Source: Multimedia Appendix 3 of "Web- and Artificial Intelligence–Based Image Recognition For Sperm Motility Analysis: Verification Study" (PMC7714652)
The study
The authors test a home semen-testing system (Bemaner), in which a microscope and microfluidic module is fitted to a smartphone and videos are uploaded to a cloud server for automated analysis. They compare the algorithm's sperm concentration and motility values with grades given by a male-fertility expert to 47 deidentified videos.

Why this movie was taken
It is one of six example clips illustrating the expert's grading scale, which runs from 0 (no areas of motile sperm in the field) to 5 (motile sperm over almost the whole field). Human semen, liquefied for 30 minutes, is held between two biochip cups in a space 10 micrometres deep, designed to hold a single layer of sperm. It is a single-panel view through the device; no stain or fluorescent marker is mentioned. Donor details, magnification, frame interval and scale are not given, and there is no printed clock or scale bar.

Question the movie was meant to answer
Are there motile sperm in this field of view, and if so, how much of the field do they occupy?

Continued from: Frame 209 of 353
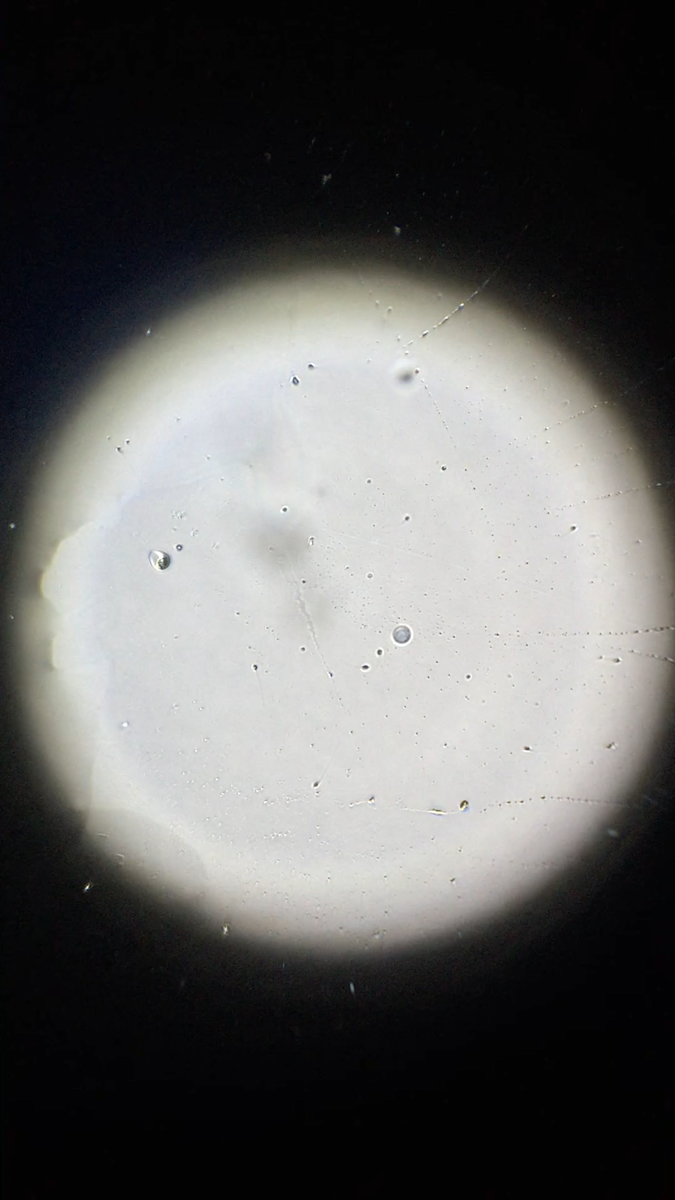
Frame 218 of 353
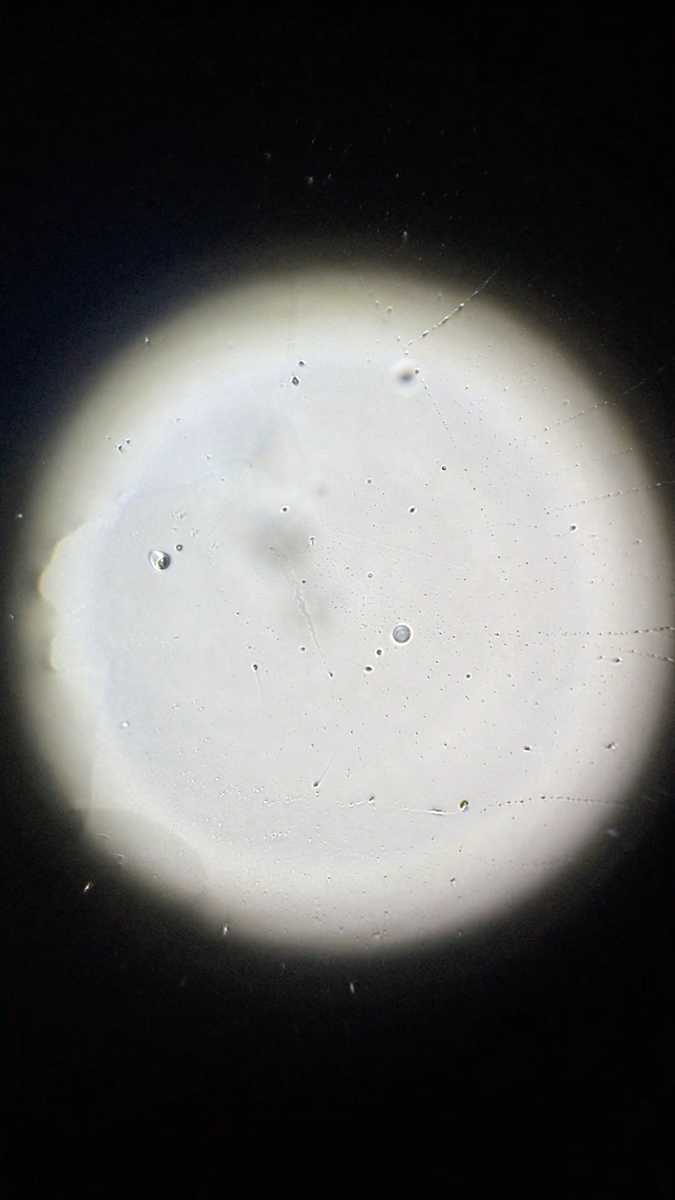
The swimmers keep their propulsion, and two continue to curve in opposite senses. The upper-field sperm that had turned around now climbs more upward than rightward, as its arc keeps tightening its course toward vertical beneath the small side-to-side swing of the head. The sperm beyond the bulging margin bends further right, onto an up-and-right diagonal. Sustained turning fits a lasting beat asymmetry or surface steering better than random jitter.

The other upper-field swimmer passes above its stationary particle without being held. At the upper rim the two sperm still diverge, one heading left and the other bending from rightward to downward; the one heading left now covers slightly more ground than the sperm beyond the margin, so pace varies between cells and perhaps over time.

The slow sperm inches right and slightly down, on a course that would pass below the stationary sperm beside the round body. That cell, the body and the other immotile tailed cells stay put, so motility remains sparse and self-driven.

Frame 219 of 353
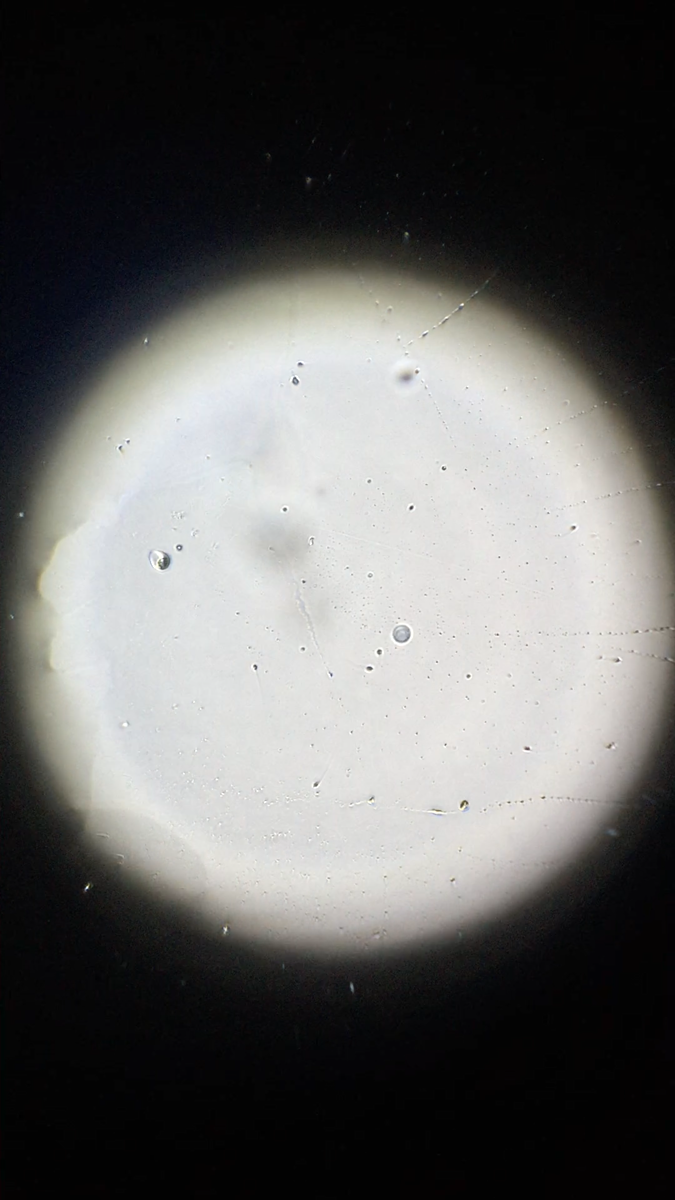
The motile sperm stay under flagellar power, though one frame allows only small steps. The upper-field sperm that had turned around now moves mainly up and marginally left, while a particle just beyond it holds still. The upward part continues its recent climb and fits the arc still turning in the same sense; the slight leftward part is the size of its usual head swing.

The other upper-field swimmer continues left past its stationary particle, and the sperm beyond the bulging margin inches up and to the right, so both keep their courses. The slow sperm edges right, still below the stationary sperm beside the round body. Its faint trailing flagellum lies differently from a frame ago, while the tail of an immotile sperm low in the field keeps the same line even where it fades, so this is most likely the beat itself. The round body and immotile tailed cells hold position, leaving motility sparse and self-driven.

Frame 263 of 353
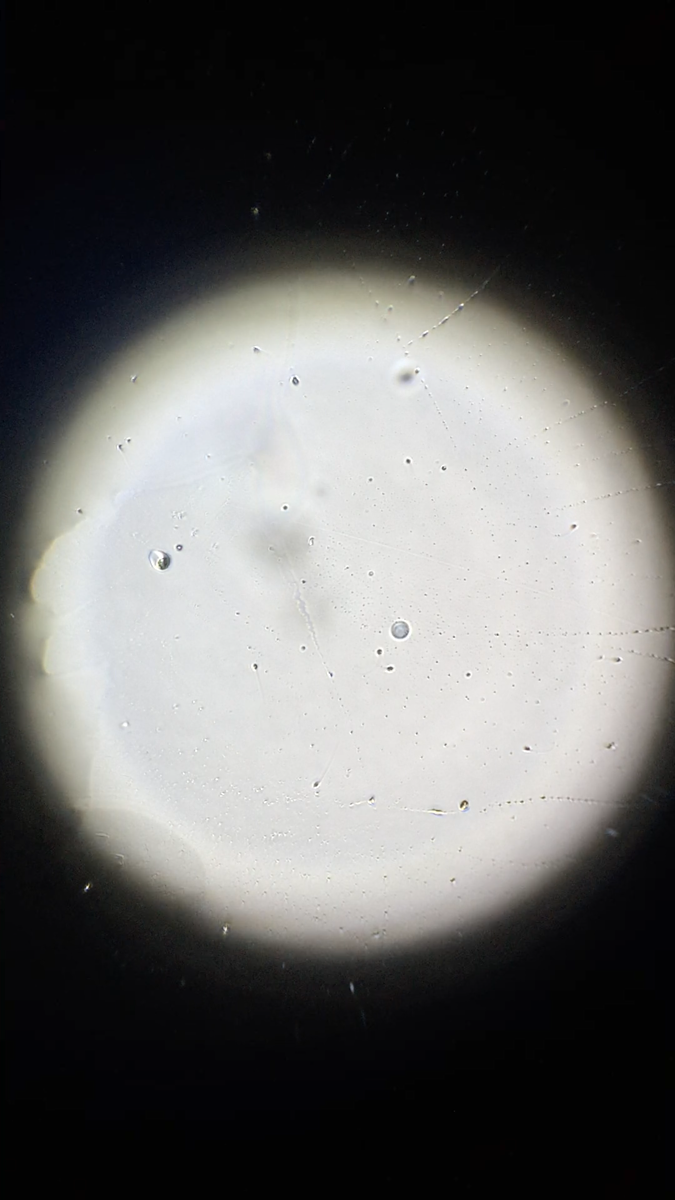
The motile sperm keep their flagella driving at steady pace, and by now three of them have turned through a full circle. The upper-field sperm climbs up and then slightly left, back on the heading it had when the clip began. The sperm beyond the bulging margin swings from an up-and-right course through rightward to slightly downward, regaining and passing the rightward heading with which it arrived and coming back close to that margin. The second sperm at the upper rim comes down the far side of its own loop toward the particle it skimmed earlier. The last two turn in the same sense, opposite to the upper-field cell. Loops this regular strengthen the case for a fixed flagellar asymmetry, steering along a wall of the thin gap, or both.

The slow sperm passes below the stationary sperm beside the round body without being held, still covering less than half the distance of the fastest cells. The other upper-field swimmer leaves its stationary particle behind, and the sperm in the upper-left margin keeps heading down and left.

The round body and loose particles creep a little while the margin edges outward, but tailed neighbours stay almost put, so motility remains sparse and self-driven.

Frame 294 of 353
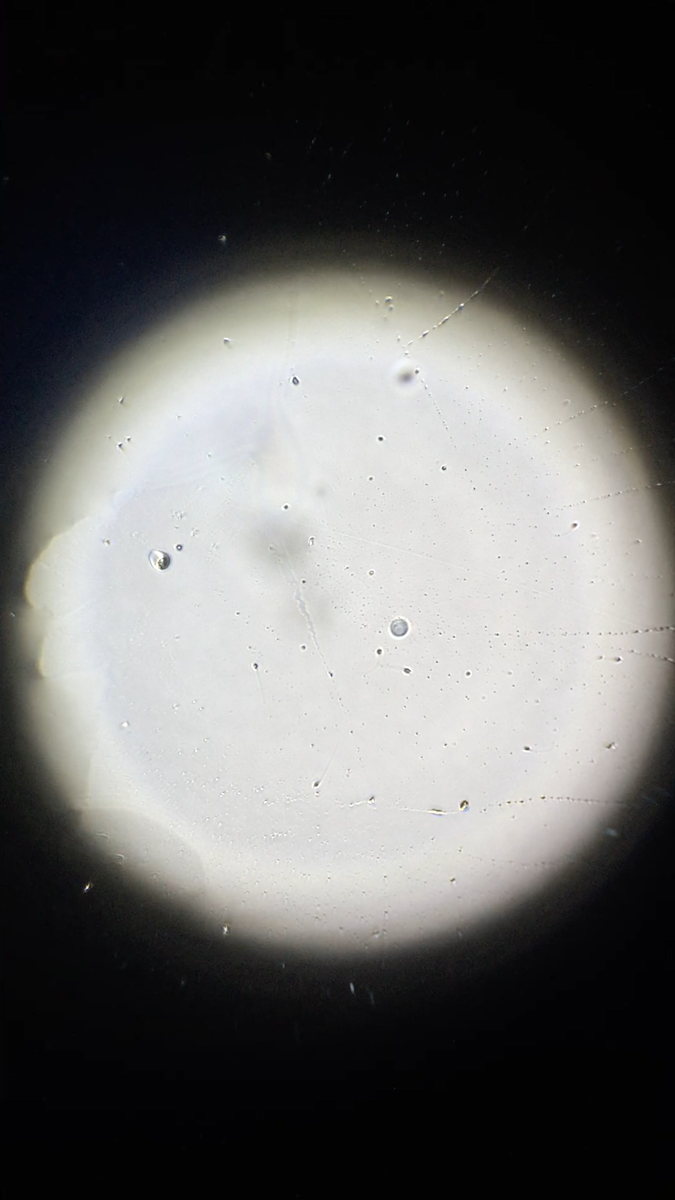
The three circling sperm are all into a second loop, each keeping its own turning sense. The upper-field cell swings from upward to a diagonal up and left, nearly back on the leftward heading of its first lap. The sperm at the margin bends from rightward to mostly downward, crossing inward over the bulging margin at an even pace while that margin creeps outward. At the upper rim the third comes down and left past the stationary particles it passed on its first lap, without stopping. Bending this consistent makes chance wandering unlikely and fits a lasting flagellar asymmetry, a chip wall that steers the cell, or both. The unhindered crossing again suggests that the margin is no barrier at the sperm's depth.

The slow sperm keeps moving right, now past the round body, its flagellum trailing behind the head; it still covers less than half the distance of the fastest cells. The other upper-field swimmer continues left. The tailed neighbours hold still and the round body barely shifts, so motility remains sparse but sustained.

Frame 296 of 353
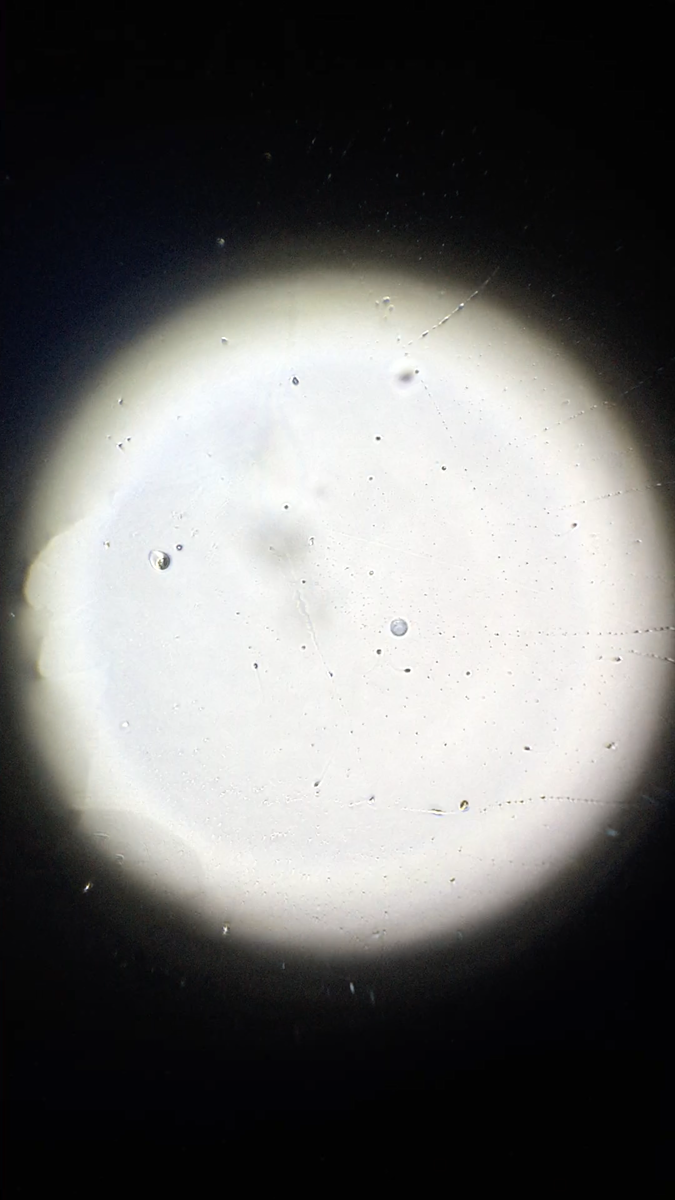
The motile sperm stay under flagellar power, with no visible stall, though two frames allow only short steps. The upper-field sperm now moves mainly left, where its recent course ran diagonally up and left. That is the direction expected if its arc is continuing, but over so short a step head swing could contribute. The sperm that crossed back over the bulging margin inches downward, the other upper-field swimmer keeps left, and the one in the upper-left margin still descends.

The slow sperm barely advances beyond the round body, but it is visibly beating. Its trailing flagellum goes from a nearly flat line to a clear bend, while the tails of immotile sperm keep their shape. Its head also loses a bright stripe and looks more compact, which may be the flattened head tilting or rolling about its axis; the stripe had mostly gone a frame before the field brightened, so the exposure change alone does not explain it. The tailed neighbours and the body hold their positions, leaving motility sparse and self-driven.

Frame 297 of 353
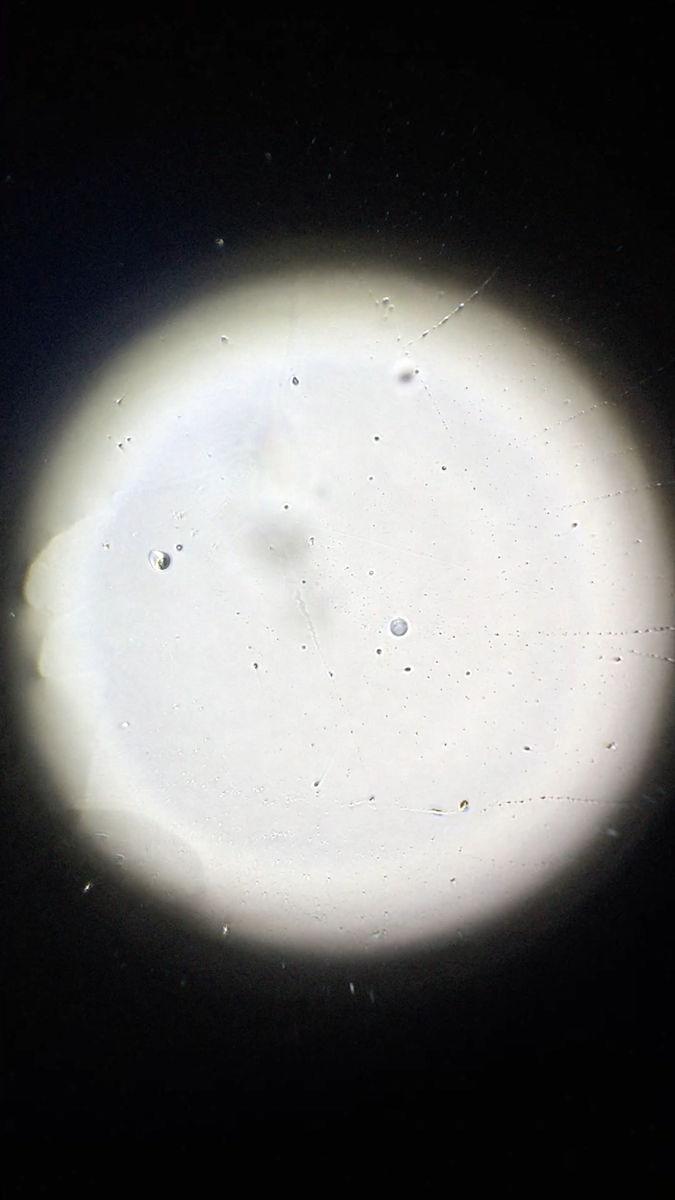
Progression continues but is barely measurable in one frame. A sperm in the upper field steps slightly left while nearby particles hold still, so its own flagellum probably moved it. Both upper-field cells were already heading that way, so this shows continued swimming but adds little about whether the curved arc is still turning.

The slow sperm beyond the round body stays almost in place, as expected for such a weak swimmer over one frame, so this is not evidence that it has stopped. Only the first part of its trailing flagellum can be followed, and it lies at a different angle from the bend of a frame ago, which fits the beat carrying on. The fading of the far end is less telling: immotile tails also lose some contrast here and the round body regains its halo, so image processing probably contributes. The round body and tailed neighbours stay put, and motility remains sparse.

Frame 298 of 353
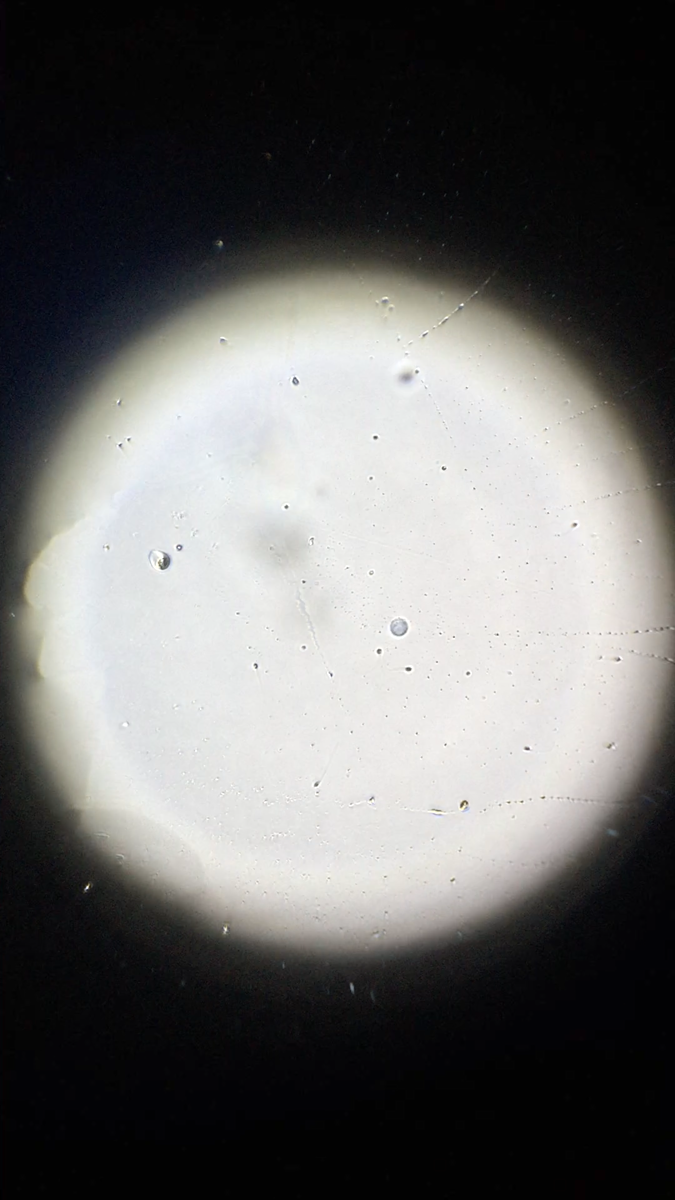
The motile sperm are still swimming, but one frame allows only tiny steps. The upper-field circling sperm shifts left and slightly up, while the nearby particle and the round body hold still, so its flagellum rather than flow is the likely source of movement. The slight upward part is too small to say whether its arc has straightened or the head has swung. Closer to the upper-left rim, one sperm edges left and another, in the dim margin, continues downward. Their differing directions again fit separately powered cells.

The slow sperm beyond the round body scarcely advances. Its trailing flagellum can be followed again over much of its length, as a shallow curve unlike the bend of two frames ago, so the flagellum is still changing shape as it would in a beat, whatever image processing adds to its fading. The tailed neighbours remain fixed, and motility stays sparse and scattered.

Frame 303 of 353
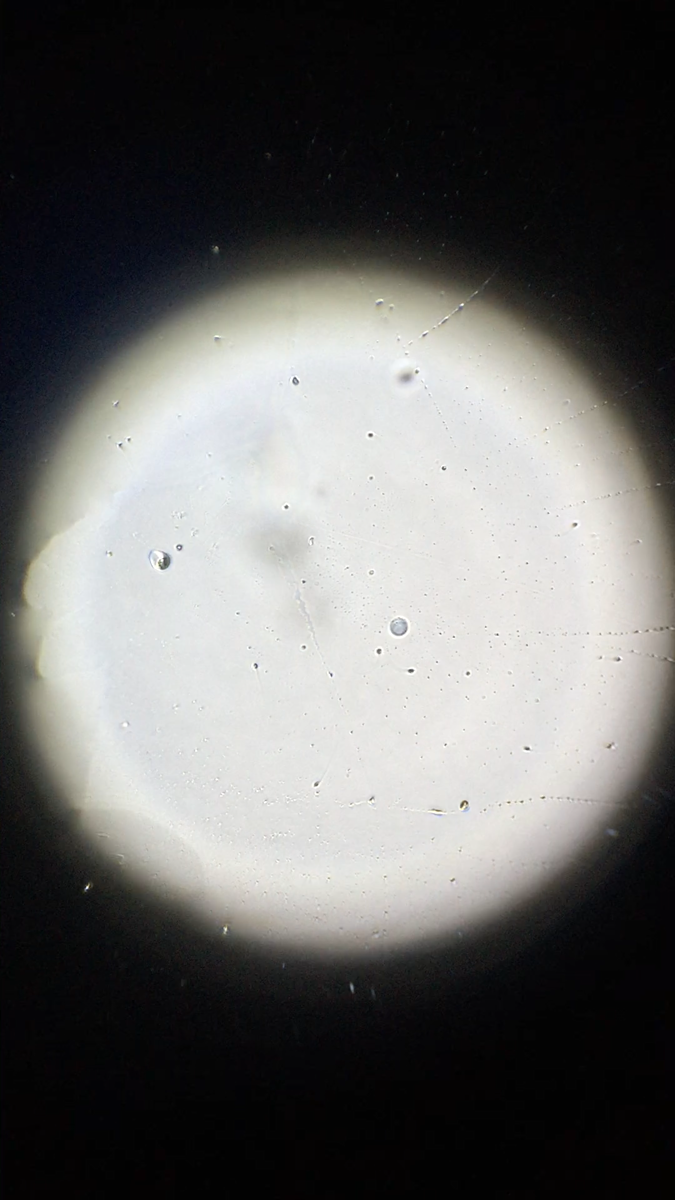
The motile sperm keep swimming steadily, and the circling cells keep to their curves. The upper-field sperm moves left with only a slight rise, so its arc has carried it almost back to the leftward heading of its first lap. The sperm that crossed back over the bulging margin moves down and slightly right, a little nearer to straight down than before, as continued bending in its usual sense would give.

At the upper rim, the third circling sperm slips leftward past the stationary particles and leaves them behind, so passing close did not hold it. The slow sperm gains only a little ground to the right. Its flagellum lies on one side, then the other, of the line behind the head over these frames, so the beat that drives it is visible although the frames are too few per cycle to trace the whole wave. The round body and tailed neighbours hold still, so motility remains sparse and self-driven.

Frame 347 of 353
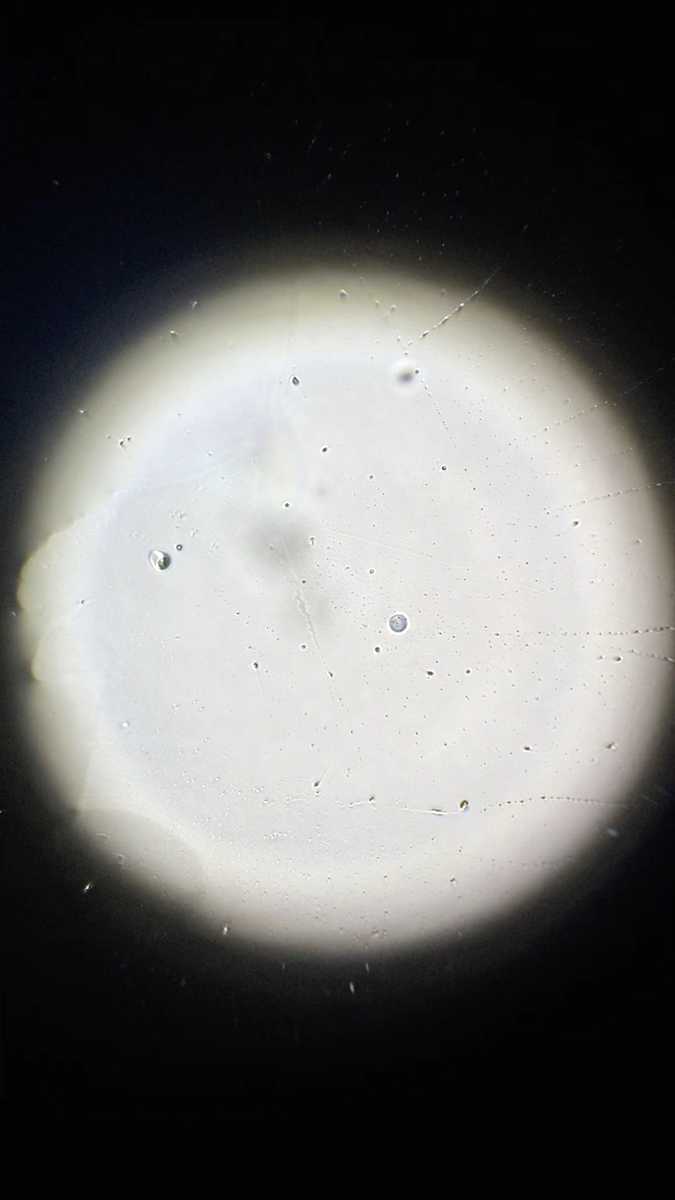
The motile sperm keep swimming, and the circling cells are well into their second loops, with turning senses unchanged. The upper-field sperm runs left and then bends down and left, as it did on its first lap. The sperm inside the bulging margin first moves almost straight down, then swings down and left at an even pace. The third, at the upper rim, runs left and begins to turn upward, retracing the shape of its first loop a little farther left. A lasting flagellar asymmetry, steering by a chip wall, or both remain the likely causes.

The sperm that left along the upper rim early in the clip has swept round through the dark margin and now comes down and left into brighter light, a broader arc in the same sense as the upper-field cell's. Another sperm has entered the dark upper-left margin, heading right. The other upper-field swimmer and the sperm that started in the upper-left margin both head mainly left. The slow sperm moves right toward another particle, still covering under half the distance of the faster cells.

The round body and the stationary sperm below it shift slightly upward together, suggesting a weak local flow, while tailed neighbours barely move and may be held to the chip. Motility therefore remains sparse, scattered and sustained.

